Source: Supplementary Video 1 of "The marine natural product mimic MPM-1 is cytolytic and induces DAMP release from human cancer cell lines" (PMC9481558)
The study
The authors test MPM-1, a small synthetic amphipathic molecule modelled on marine natural products (the eusynstyelamides), on cultured human cell lines, and ask whether and how it affects the cells.

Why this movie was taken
It is part of a live-imaging series in which HSC-3 cells (human oral squamous cell carcinoma, adherent) were given different doses of MPM-1 at different seeding densities. Here the dose is 8.5 µM (1x the IC50 from a separate 4 h assay). The density appears to be 75,000 cells/cm2 (about 80% confluence), judging from where the text cites the video. Cells were seeded on fibronectin-coated glass the day before; MPM-1 in complete medium was added just before imaging. Single panel, greyscale transmitted-light view; no fluorescent marker is mentioned. Pictures were taken about every 3 min for 23 h; the file has about 238 distinct frames, so some time points may be skipped. A printed clock at top left runs from 0 to 23 hour. No scale bar is given.

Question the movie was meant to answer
Do the shape, movement and condition of the cells change during exposure to this dose, and if so, when and how?

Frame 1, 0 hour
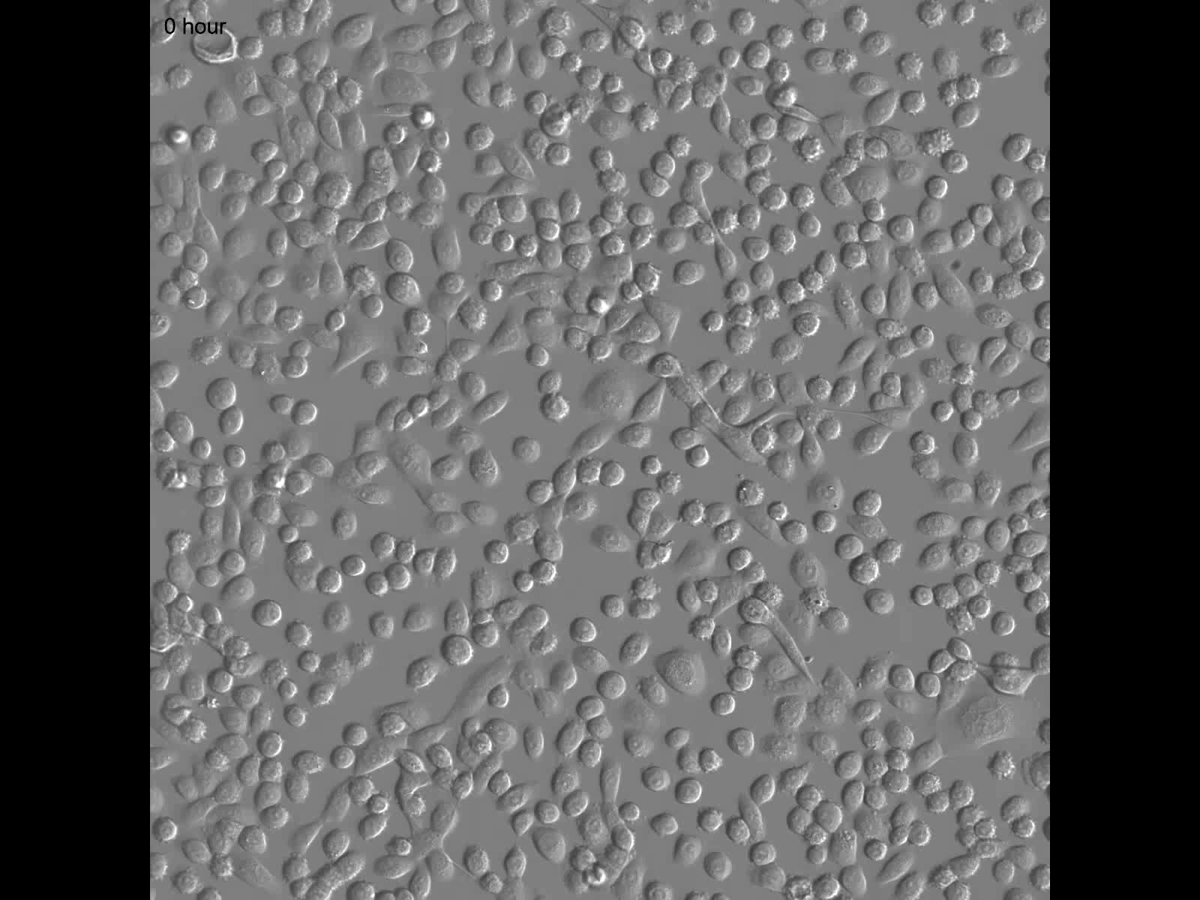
These HSC-3 cells are a migratory oral squamous carcinoma line. Normally their integrins grip the fibronectin coat and couple it to actin, so that a cell spreads, extends lamellipodia, crawls, and rounds up only briefly to divide. Their survival depends on an intact plasma membrane, which holds ion gradients and volume steady, and on working mitochondria and lysosomes. MPM-1 is amphipathic, so it could insert into and disrupt the plasma membrane, or enter and damage membranes inside; the film tests whether, when and how 8.5 µM does either.

At the start the population is mixed and mostly poorly spread. Many cells are compact and rounded, with steep edges in this relief-like contrast, and a good number have knobbly surfaces, either small blebs or membrane folded up by retraction. Others remain flat, polygonal or spindle-shaped, with long processes and visible nuclei, so adhesion and cytoskeletal tension persist there. Too many cells are round for mitosis to explain. Incomplete spreading, the stress of the medium change, or a very early drug effect are all possible, and one frame without an untreated control cannot separate them. Most cells still have distinct outlines and internal relief, with no widespread swelling or lysis; a few highly refractile bodies are probably already dead or detached cells.

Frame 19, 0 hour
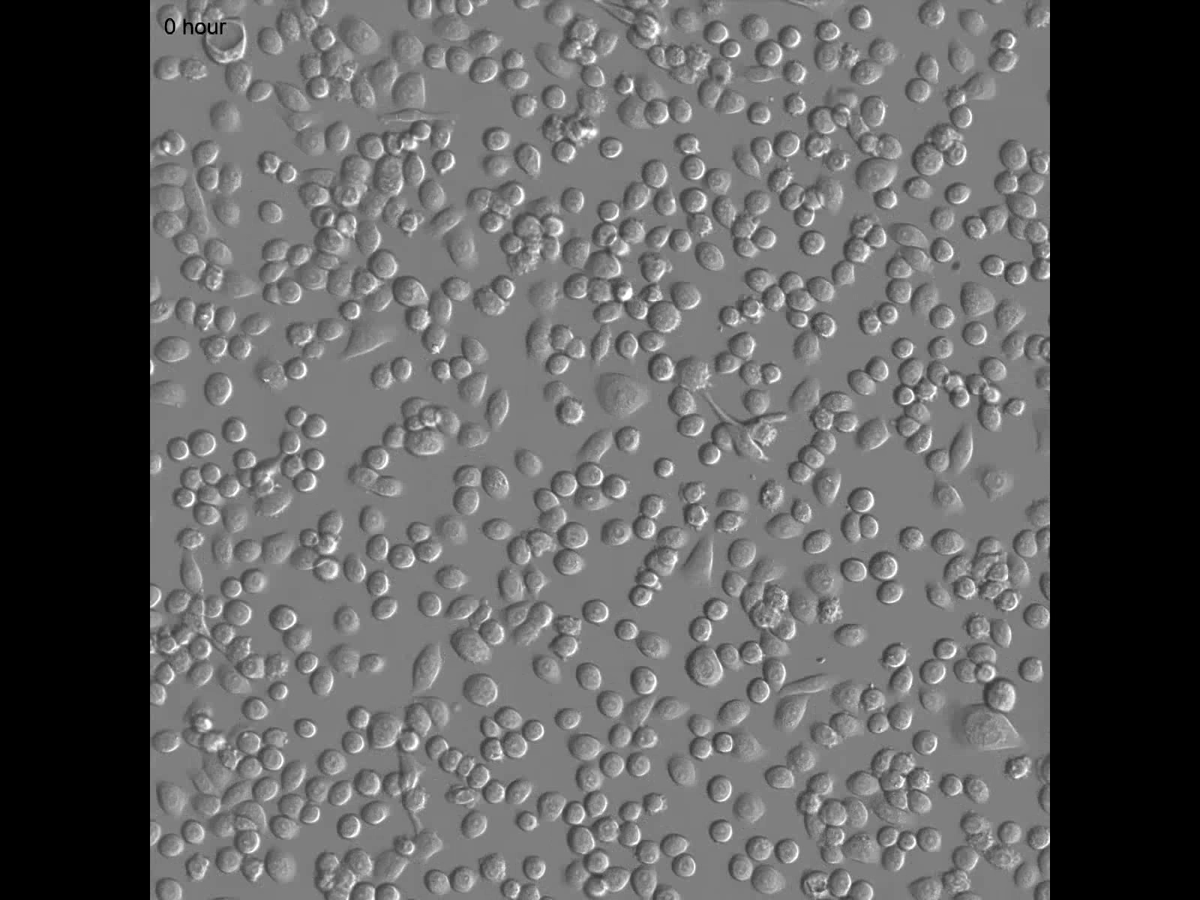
The HSC-3 cells are losing their spread shape within the first hour: they are retracting rather than finishing attachment, which weakens incomplete spreading as the main explanation for the round cells. The first few frames are almost the same picture, so the apparent pause at the start is not a biological lag. In the next pictures, long spindle cells pull in or lose their processes, and a broad, flat cell with a clear nucleus becomes compact and steep-edged. Some flat cells persist, so the response is uneven.

Such retraction needs integrin adhesions to weaken, actomyosin tension to rise, or both; MPM-1 could cause this through membrane or energy stress, but handling stress remains possible without a control. Many knobbly cells now have smoother outlines, so surface folds or blebs have probably been reabsorbed or stretched out, perhaps by mild swelling. Neighbours gather into chains and clumps, probably because cell–cell contacts outlast their grip on fibronectin. Most cells keep sharp edges and visible nuclei, so this is shape collapse without obvious widespread lysis.

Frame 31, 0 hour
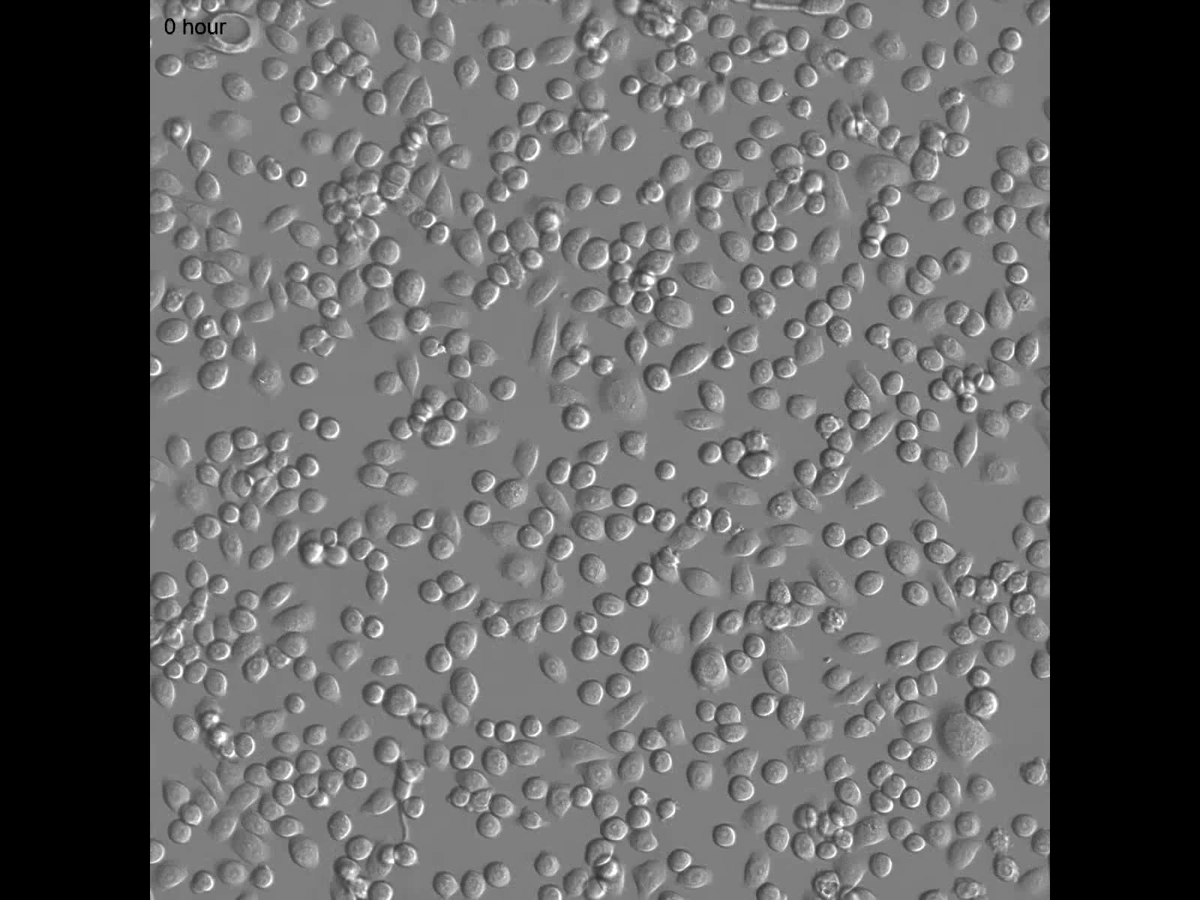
Many HSC-3 cells are now gripping the fibronectin and spreading, so the adhesion machinery still works at this dose. Previously round, steep-edged cells become lower, oval, spindle-shaped or polygonal, some with thin fringes at their edges, and nuclei show more clearly. This probably reflects new integrin adhesions and actin-driven protrusion, which also need ATP. The earlier note's general shape collapse now looks overstated; slow attachment or recovery from handling again explains much of the initial rounding.

Knobbly surfaces become rarer as cells flatten, which favours unfolding of stored membrane over swelling. The response remains mixed: one branched cell pulls in its long processes early and ends in a compact cluster, and many cells stay round. One broad cell becomes very faint, either from extreme thinning or from early loss of contents. There is no widespread lysis, but early spreading does not rule out slower damage inside the cells.

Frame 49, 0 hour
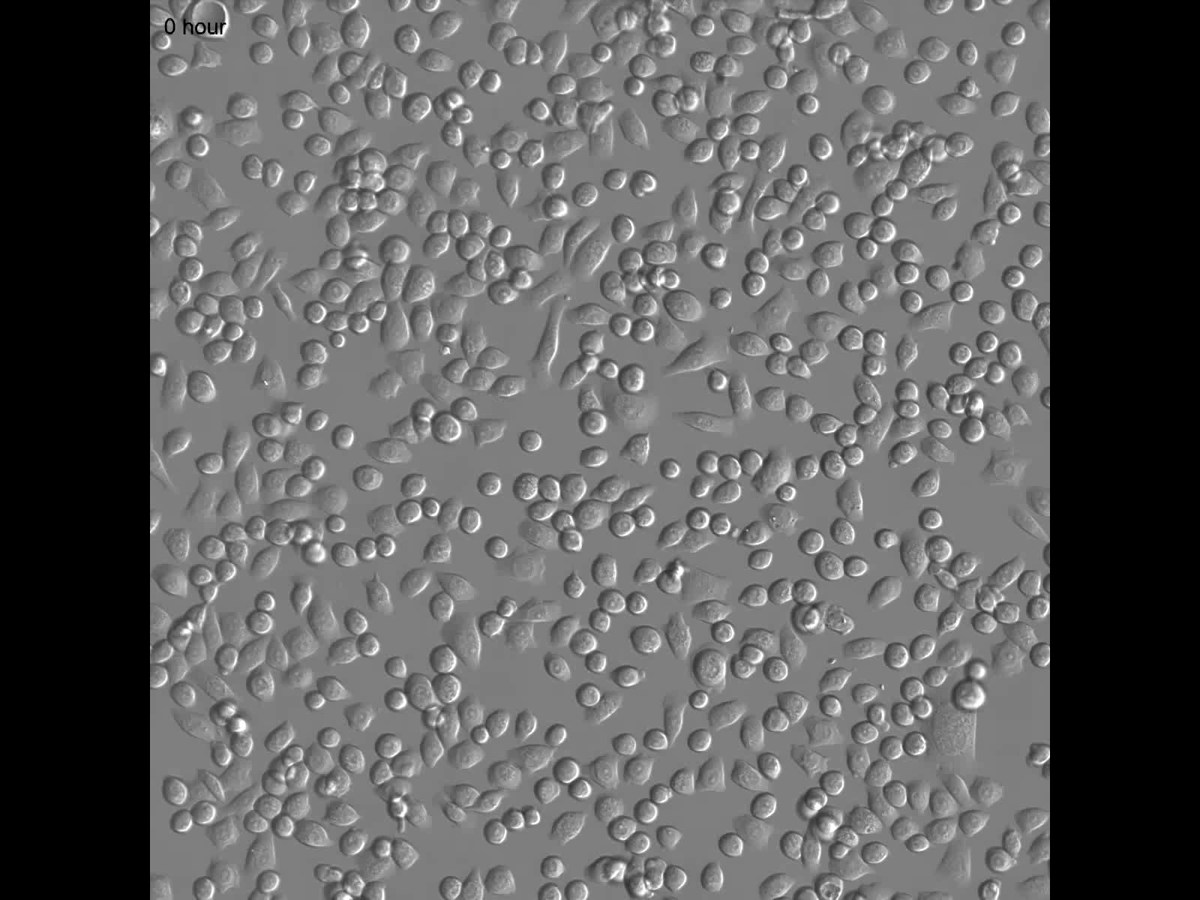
The HSC-3 cells are still attached and motile, with continued shape changes but no population-wide collapse. An oval cell draws out into a tapered, polarised shape with a broad, thin front, and a very large cell changes from round to a long block with a thin skirt. This probably reflects actin-driven protrusion balanced by integrin grip and actomyosin pull. An angular cell pulls in its corners to become oval, then appears to flatten again, so retraction can be reversible and is not by itself a sign of death.

A knobbly cell within a small cluster appears smooth as its neighbour spreads, while another stays rough and a third flattens with a ragged edge and bright granules, perhaps stressed organelles or ingested debris. Many cells remain round, so spreading is incomplete. A broad, faint cell keeps its outline and nucleus throughout; if it is the one noted earlier, thinning now fits better than leakage. Most membranes therefore seem to be holding, though subtle permeabilisation or mitochondrial damage would not show here.

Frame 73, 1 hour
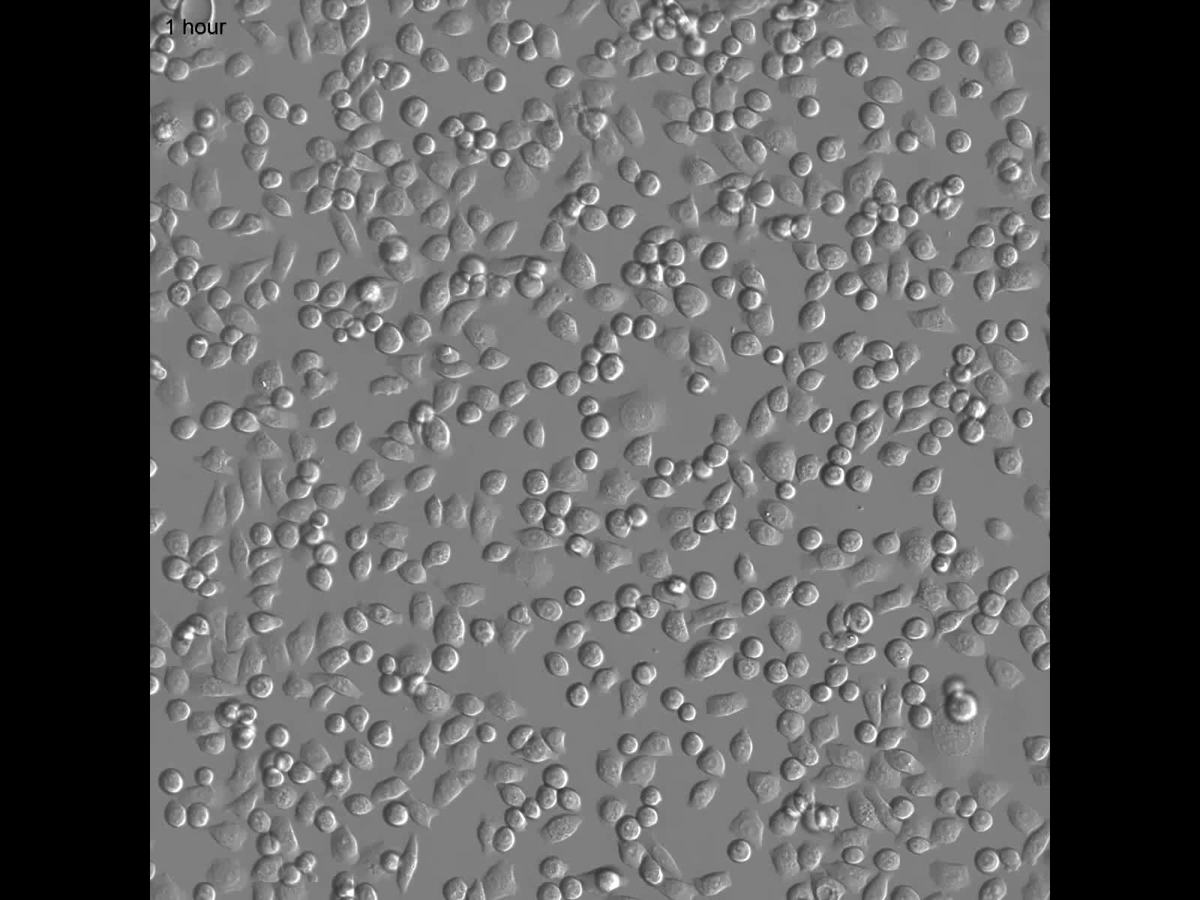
The HSC-3 cells are still remodelling their attachments, and the longest cells now tend to shorten while many others stay flat or oval. A long spindle cell holds its shape at first, then quickly pulls in one end, passes through a club shape and finishes as a compact oval. A tapered cell beside the broad, faint cell loses its tail and becomes an oval with a thin skirt. This fits release of rear integrin adhesions and actomyosin contraction, a normal step in crawling. If such cells do not re-extend, it could instead be early failure of polarity under MPM-1.

Another cell broadens into a polygon, becomes pointed, then narrows, so protrusion and retraction both still work. Round cells continue to shift and regroup into short chains. The broad, faint cell keeps its nucleus, which further supports thinning over leakage. A few cells look ragged or brightly granular, possibly dying, but most outlines remain intact, with no sign of rapid, population-wide lysis.

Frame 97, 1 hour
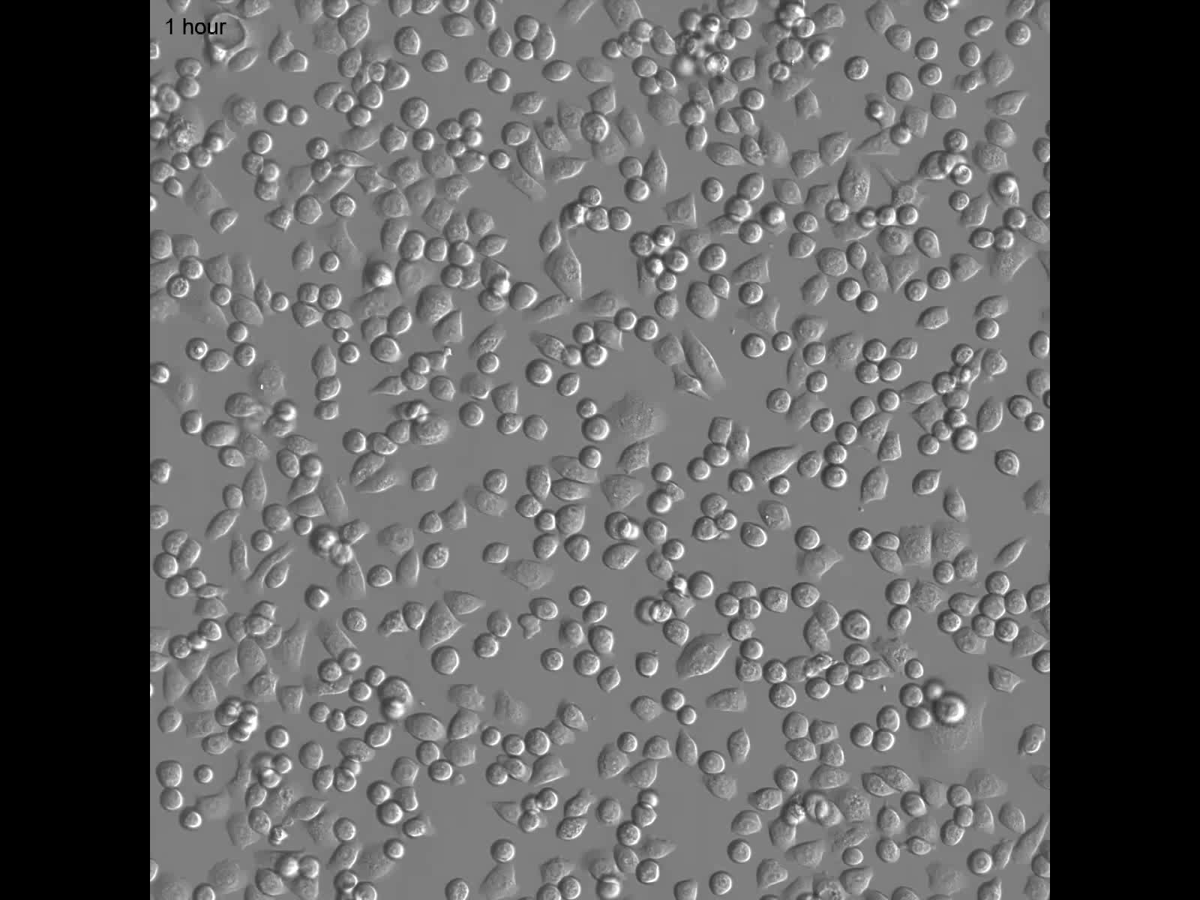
The HSC-3 cells are still crawling and rebuilding their polarity, which weakens the earlier suggestion that shortening meant early polarity failure. An oval cell near a round-cell cluster draws into a diamond with a pointed tail, and two plump cells elsewhere lengthen into spindles. Meanwhile, a long bridging cell pulls in early, passes through a wedge shape and is lost among its rounded neighbours. Extension and retraction side by side fit continuing cycles of actin protrusion, integrin grip and actomyosin pull, so ATP supply is probably adequate in these cells.

A very faint, thin cell gathers into a smaller angular body with a clear nucleus, arguing that its faintness came from spreading rather than leakage. The other broad, faint cell fans out, with visible granules but a less distinct nucleus, probably from thinning, though damage is possible. Many cells remain round and clustered, and a few look ragged, but widespread swelling or lysis is still absent. Slower damage inside the cells remains possible.

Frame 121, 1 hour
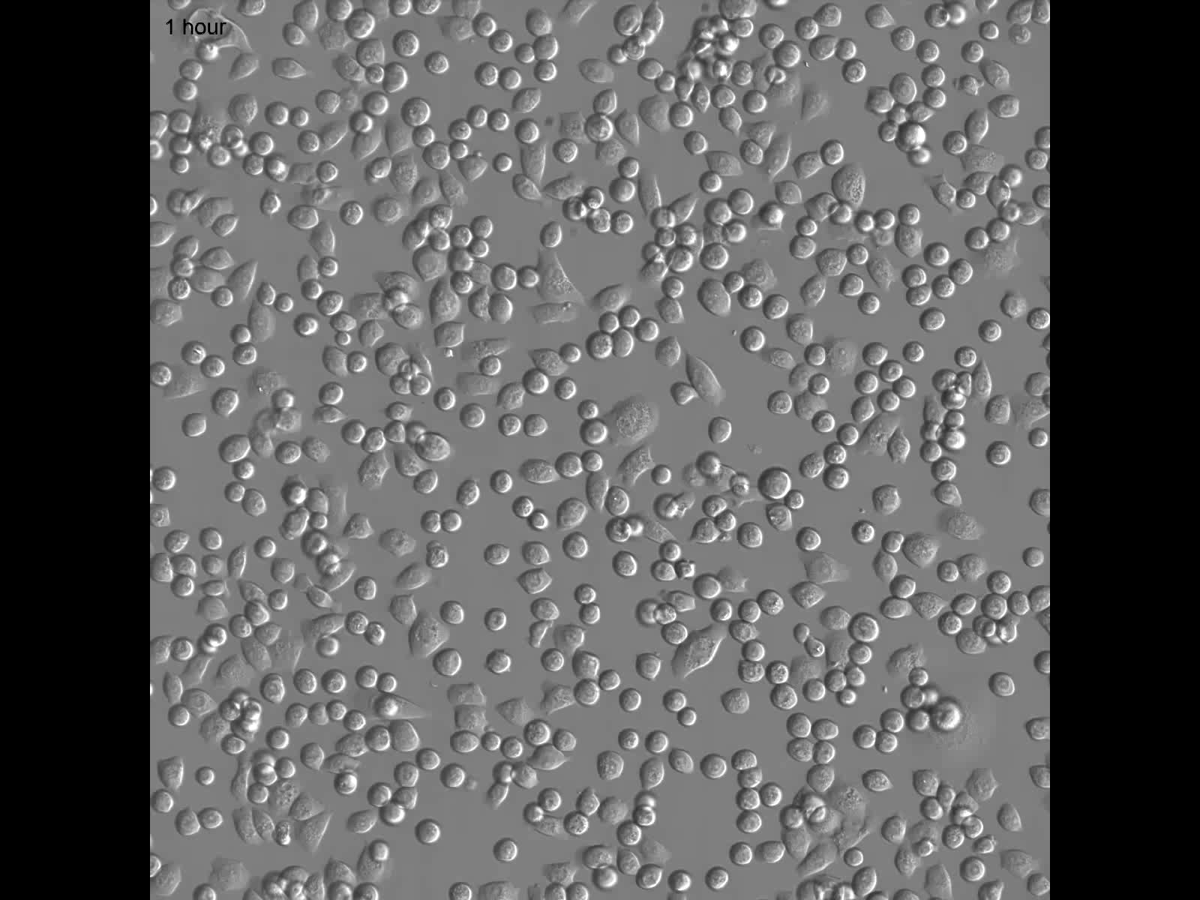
More HSC-3 cells are now giving up their spread shape than gaining it, so the balance is shifting towards rounding, and bare fibronectin opens up between small, steep-edged cells. A long spindle shortens to a teardrop, then becomes a large smooth sphere. Its size and clean outline could mean mitotic rounding, but a smaller polygonal neighbour also becomes oval, and several pointed cells round up too. Division cannot explain so many; weakened integrin grip with sustained actomyosin tension fits better, perhaps from MPM-1 stress.

The loss is uneven and partly reversible: a branched cell pulls in its processes, regrows corners, then shrinks into a compact, rough body, while one large spindle stays stretched. The fanned-out, faint cell gathers into a granular oval, arguing against lysis as the cause of its faintness. The earlier view of balanced crawling now looks too optimistic, though most outlines remain sharp, with no obvious mass lysis.

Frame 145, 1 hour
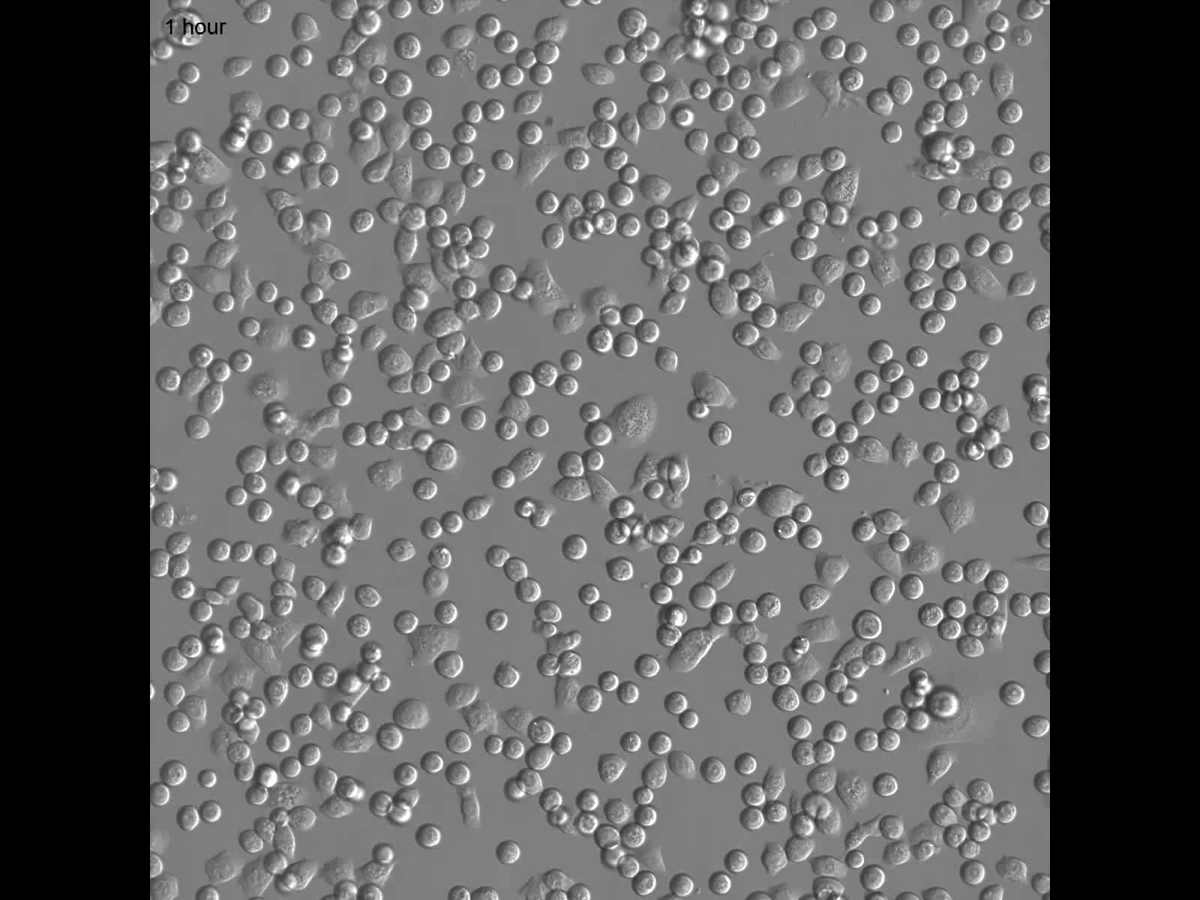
The HSC-3 population stays mostly rounded, but retraction is still reversible in some cells, so adhesion and actin have not failed outright. A large spindle beside a small round neighbour quickly shortens to a plump oval, then pushes out a broad, cornered edge. A large smooth sphere flattens into a tapered oval without visibly dividing; if it is the sphere noted earlier, mitotic rounding becomes less likely there. Meanwhile, another large oval rounds into a sphere, and a tailed cell becomes a smooth oval, so rounding continues too.

Many small round cells barely change shape, and some clusters keep nearly the same arrangement. They probably hold to neighbours or to small adhesive patches but cannot spread. Several flatter cells have coarsely granular cytoplasm, perhaps swollen vesicles or lysosomes; such texture was already present, so it is not specific evidence of MPM-1 action. Distinct outlines and nuclei in most cells still argue against mass lysis.

